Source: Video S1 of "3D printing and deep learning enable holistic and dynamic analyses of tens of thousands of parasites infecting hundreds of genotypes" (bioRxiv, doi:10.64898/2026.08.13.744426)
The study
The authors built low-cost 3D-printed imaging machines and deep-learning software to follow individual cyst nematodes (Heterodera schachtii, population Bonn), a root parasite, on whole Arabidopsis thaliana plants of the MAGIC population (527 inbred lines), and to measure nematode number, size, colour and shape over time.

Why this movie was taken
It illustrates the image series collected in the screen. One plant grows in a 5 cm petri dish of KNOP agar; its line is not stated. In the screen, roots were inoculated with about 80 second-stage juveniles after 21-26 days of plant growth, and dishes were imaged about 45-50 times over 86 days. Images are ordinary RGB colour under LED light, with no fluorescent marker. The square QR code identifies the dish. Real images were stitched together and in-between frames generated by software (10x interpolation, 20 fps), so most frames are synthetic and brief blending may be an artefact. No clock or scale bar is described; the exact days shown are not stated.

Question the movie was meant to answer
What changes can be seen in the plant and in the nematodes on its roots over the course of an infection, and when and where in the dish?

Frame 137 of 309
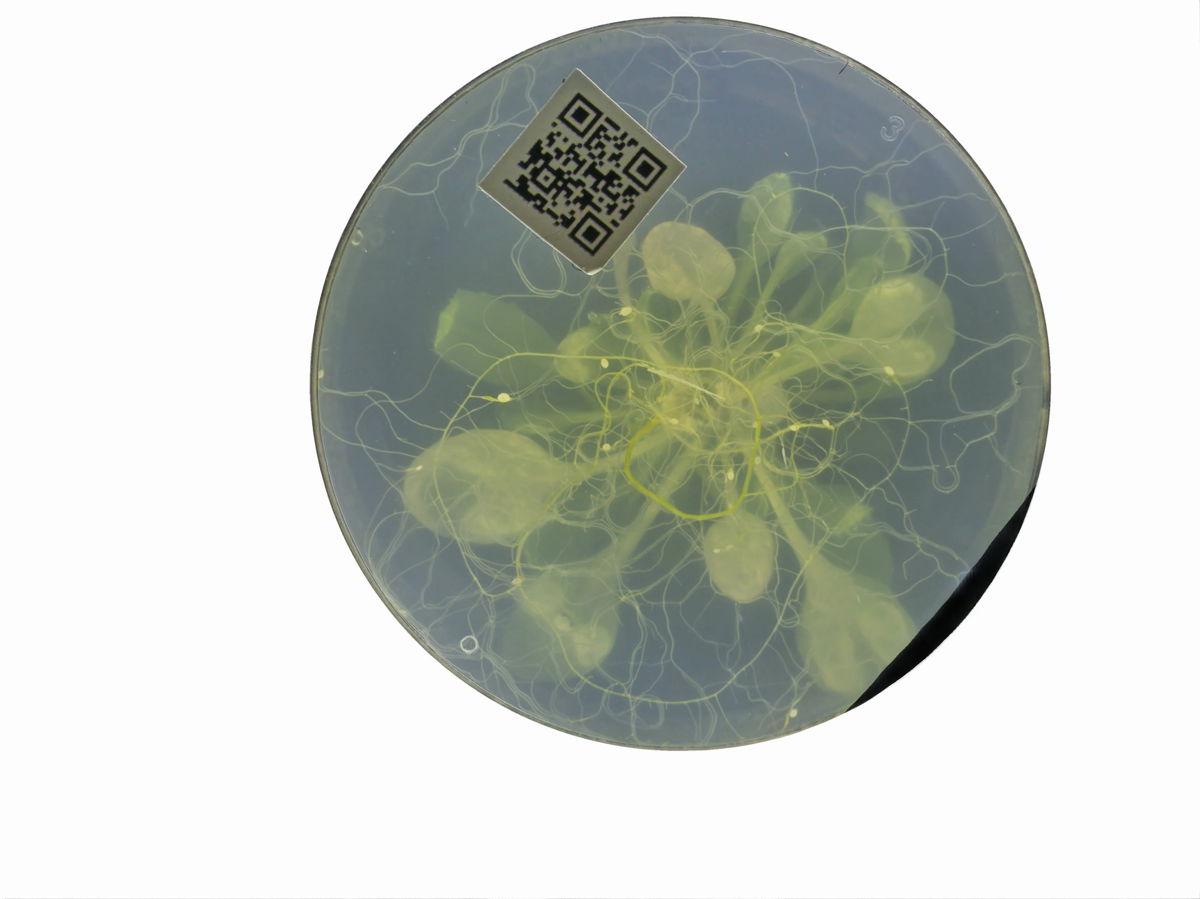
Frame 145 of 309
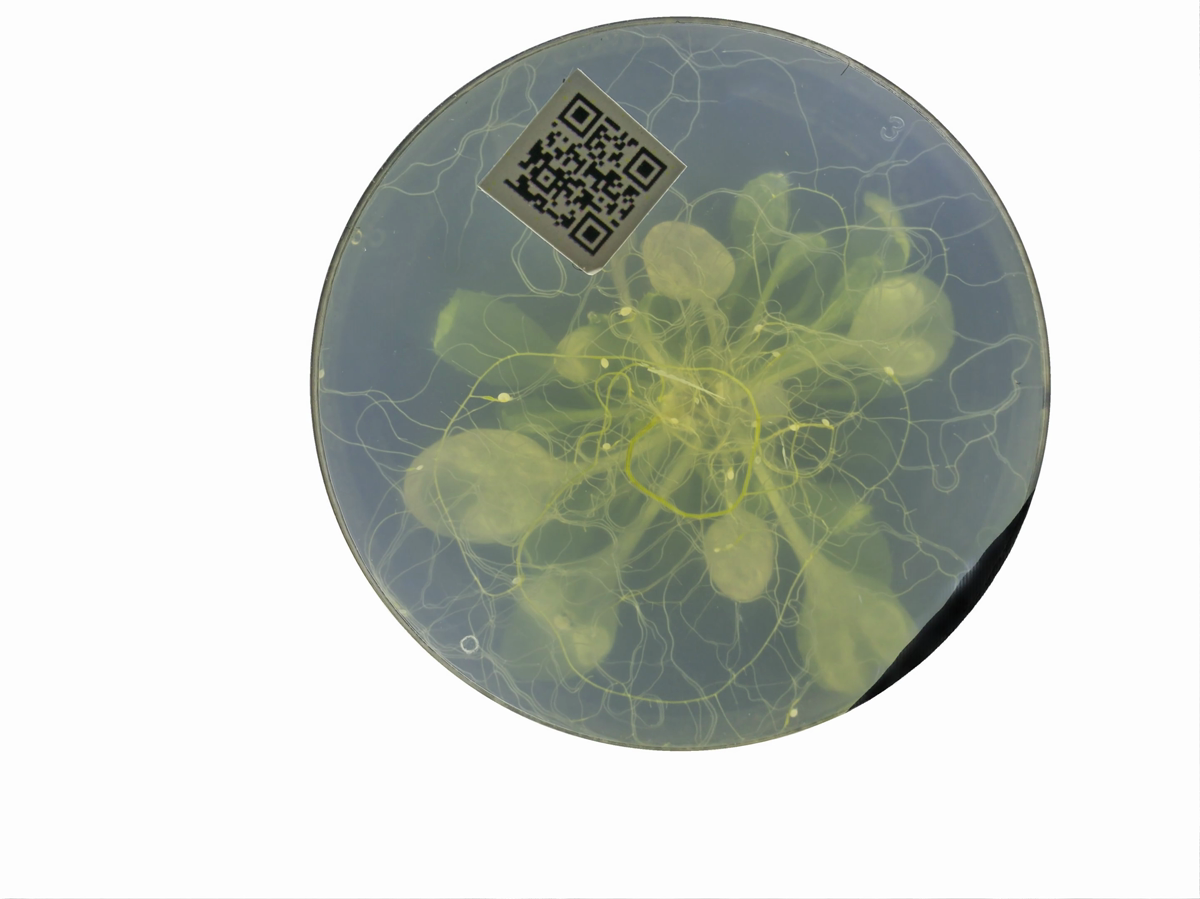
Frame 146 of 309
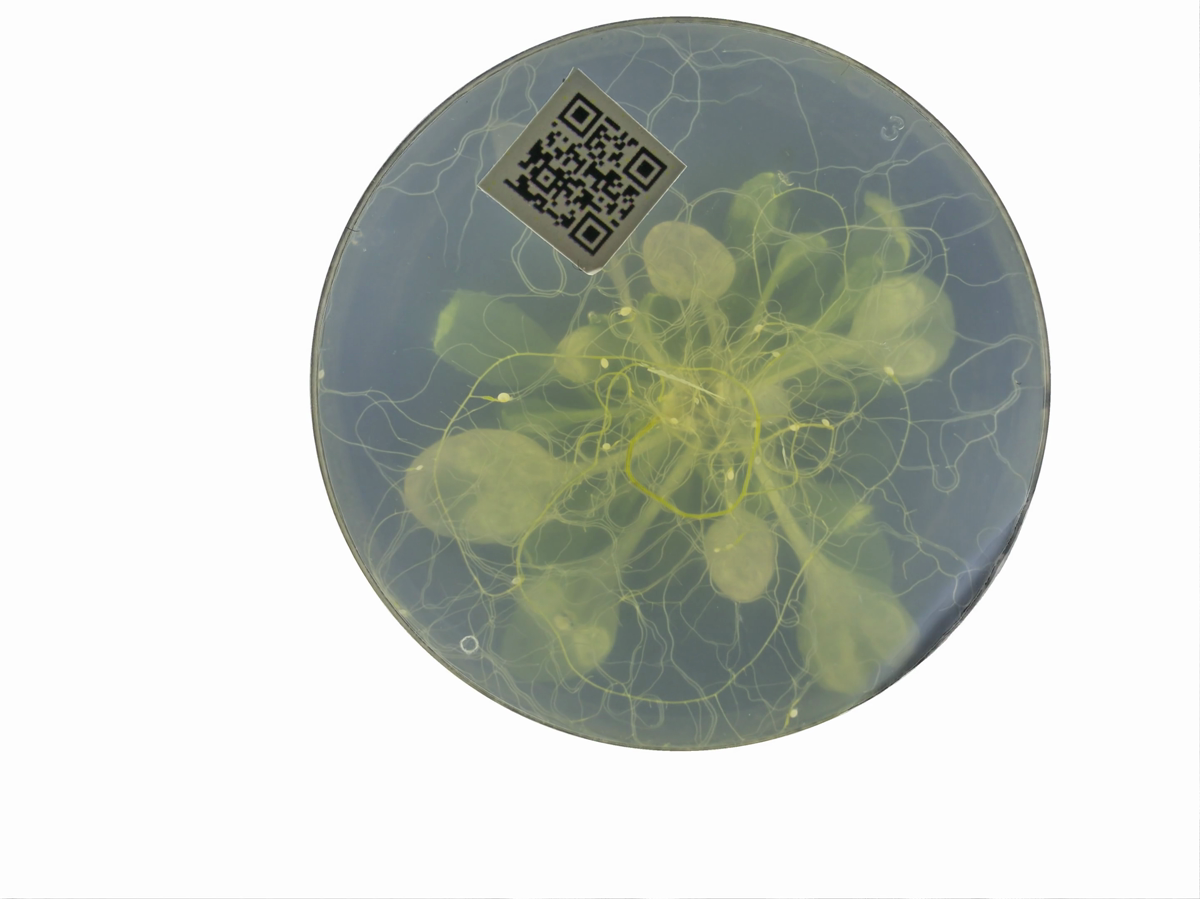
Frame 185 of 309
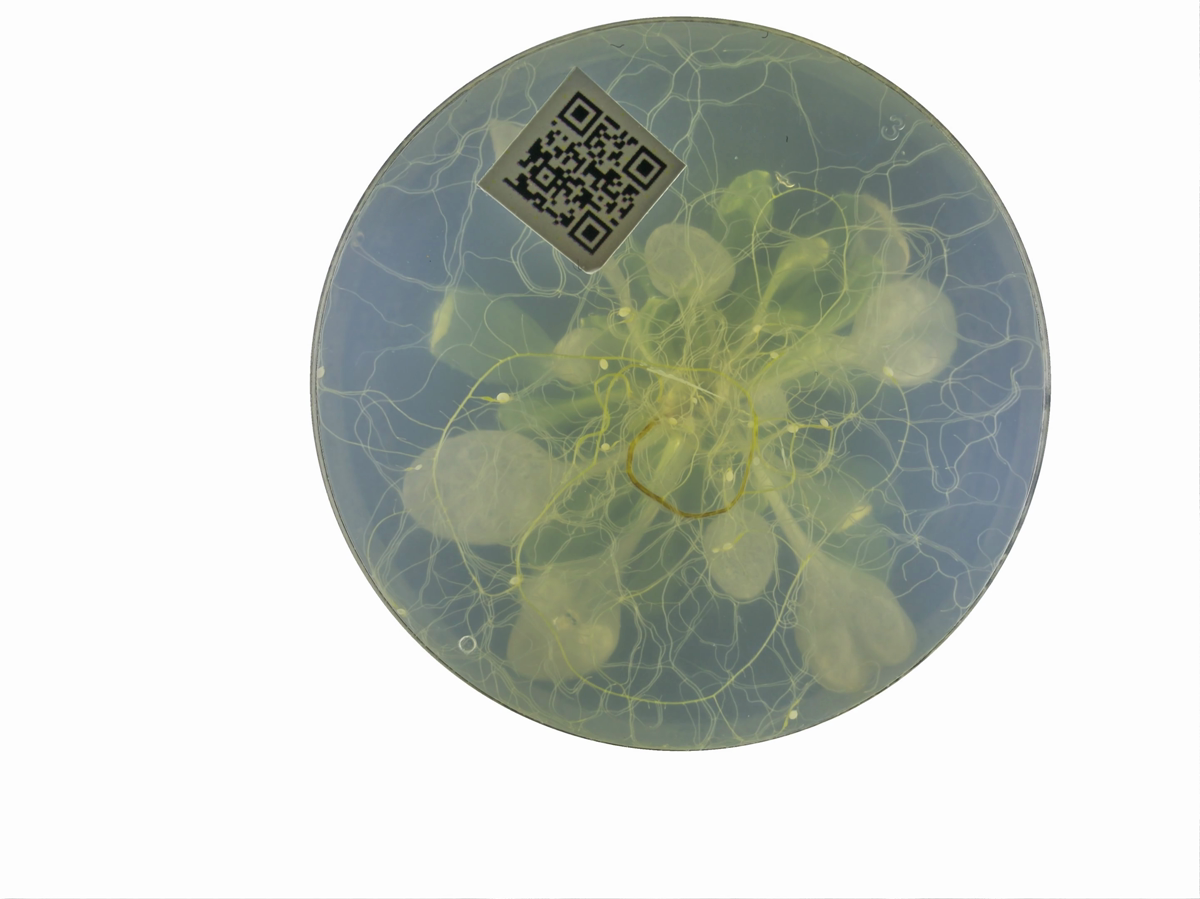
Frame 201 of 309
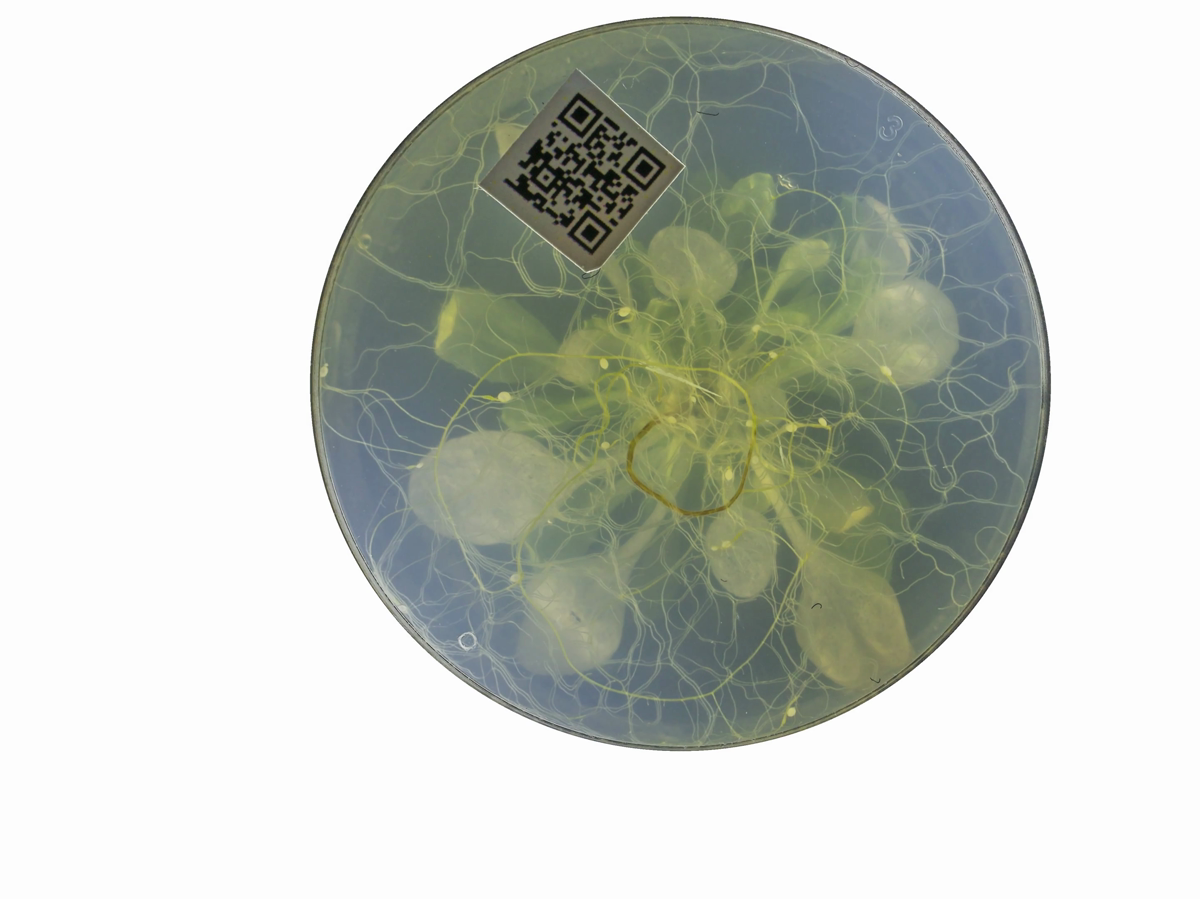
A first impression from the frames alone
Browning advances along the looping root from one flank, beginning near an attached pale body. Seen: the loop is evenly yellow at frame 146. It is brown on one side by 159, along the bottom by 177, and round most of its length by 194-201, with no collapse. The browning seems to run along one root and does not fade in everywhere at once. Small pale ovals lie near the upper end of the flank that browns first and beside the opposite flank, whereas my earlier note stressed that no females clustered there. Established: wounded, suberising or dying root tissue can accumulate phenolics. Inference: a local trigger, such as exhausted feeding tissue, a nematode entry wound or a cut in phloem supply, may start a front that moves along the vascular strand. Simple ageing remains possible, because this root was already thick and yellow early on.

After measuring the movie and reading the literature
Oldest root stretch browns, then browning spreads tipward
In one infected Arabidopsis plant, one thick root near the crown turns from yellow to brown along its basal stretch and the browning later extends toward the tip, most likely as ordinary bark formation or ageing, although no stain or uninfected plant was available to test this.

The decisive tests, uninfected plants of the same age and stains for suberin, lignin and viability, cannot be run on this movie. What follows is one root in one plant.

The first reader saw a looping root beside the crown turn brown from one side and suggested a front started by a nematode. The browning is real. The nematode start is not supported, and the front is less tidy than described.

Most frames are synthetic; recorded images fall every tenth frame. I followed the root by optical flow and compared its colour with its surroundings. No bin passes threshold up to frame 151. Three of sixteen do at 161, six at 171 and ten at 181. The outer edge moves from unit 64 to 88 of 200 by frame 191, then slowly to about 120 by 301. The distal stretch gave no positive in any of 32 images.

Over the affected length, browning comes later with distance at all five thresholds tried. Within the basal third it does not: the correlation runs from -0.57 to 0.05. The earliest measured rise, at frame 151, is part-way down the left flank. Brown at the crown junction is visible then by eye but not confirmed by the index. So the basal stretch browns patchily within about three images, and only afterwards does the edge creep tipward.

The visible females do not mark the start. The crown-side one lies among thin roots beyond the loop end. One measured root carrying two females stays yellow, as does one lateral from the browned stretch. These roots are thinner, so they weaken the nematode idea without excluding it; a hidden male or failed juvenile remains possible. Upper-left roots brown only at the end.

Ageing and cork formation in the oldest, thickest root is the best explanation. Arabidopsis periderm occupies the old root and is measured down from the hypocotyl, and its outer cells carry lignin and suberin. That it appears brown here is inference, and general senescence, with leaves paling meanwhile, is hard to separate.

The paper's searched text does not discuss root browning, but Figures 1B and S5B show brown thick roots.

One lead remains: a dark patch ahead of the brown zone near an adult female. Laterals leave nearby and the left flank was patchy without a visible female. Measuring patch distance to females and laterals across the deposited images would test it.

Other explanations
1. Whole-plant senescence or stress browning old tissue without cork: 0.2. For: leaves pale during the same interval and onset is quick along the basal length. Against: other roots remain yellow. Not separable from cork without stains.
2. Nematode-triggered (exhausted feeding site, entry wound, phloem cut): 0.12 for the main browning. For: females lie near both ends; mid-flank patch onset would suit a hidden local trigger such as a male or failed juvenile; a dark patch lies near a female. Against: no visible female at the first measured patch; 1 of 1 measured female-bearing root stayed yellow; by eye, of about 17 pale bodies in frame 291 about 3 lie near the loop and none of the others sits on an equally brown root. These control roots are thinner and probably younger, so this is not a decisive control.
3. Microbial rot or death of the root: 0.05. Against: no halo or collapse, distal part persists. Viability untested.
4. Imaging artefact: 0.02. Against: real images only, local background correction, change persists about 15 images. Single-image colour casts exist; sampling at units 0-16 is unreliable after frame 281 and the centreline is poor at 309.
(Remainder: unknown.)

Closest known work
Nearest: PMC10981931 (opened). Same: periderm covers the old basal part of the Arabidopsis root, measured as a length from the hypocotyl. Differs: uninfected 14-day roots, stained, one time point, no brown colour. What is left as new is only a live, unstained time-course of browning in one infected plant, with patchy basal onset.
PMC12350151 (opened): phellem is lignified and suberised, and wounds re-form cork in 4 days; no nematodes.
PMC10108316 (opened by word search): H. schachtii infection sites show local discoloration from necrosis along the migration tract; local and early, unlike this long, late change.
PMC9611905 (opened by word search): tannin-brown first cork cells in cork oak; another species.
PMC12014502, PMC8831901, PMC13585716: search results only, not opened.

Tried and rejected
A least-cost path redrawn in each frame jumped to other roots; replaced by optical-flow tracking. First control trace missed the female-bearing root; redone with ridge snapping. Root width was too noisy to prove thickening, so thickness is by eye. A single-threshold onset series (Spearman 0.62) was replaced by half-rise times and a five-threshold sweep; the sweep removed my earlier claim that browning begins at the crown and moves steadily outward. Distal green half-times are noise. Days per image could not be assigned. Sampling uninfected plants and staining cannot be done here.

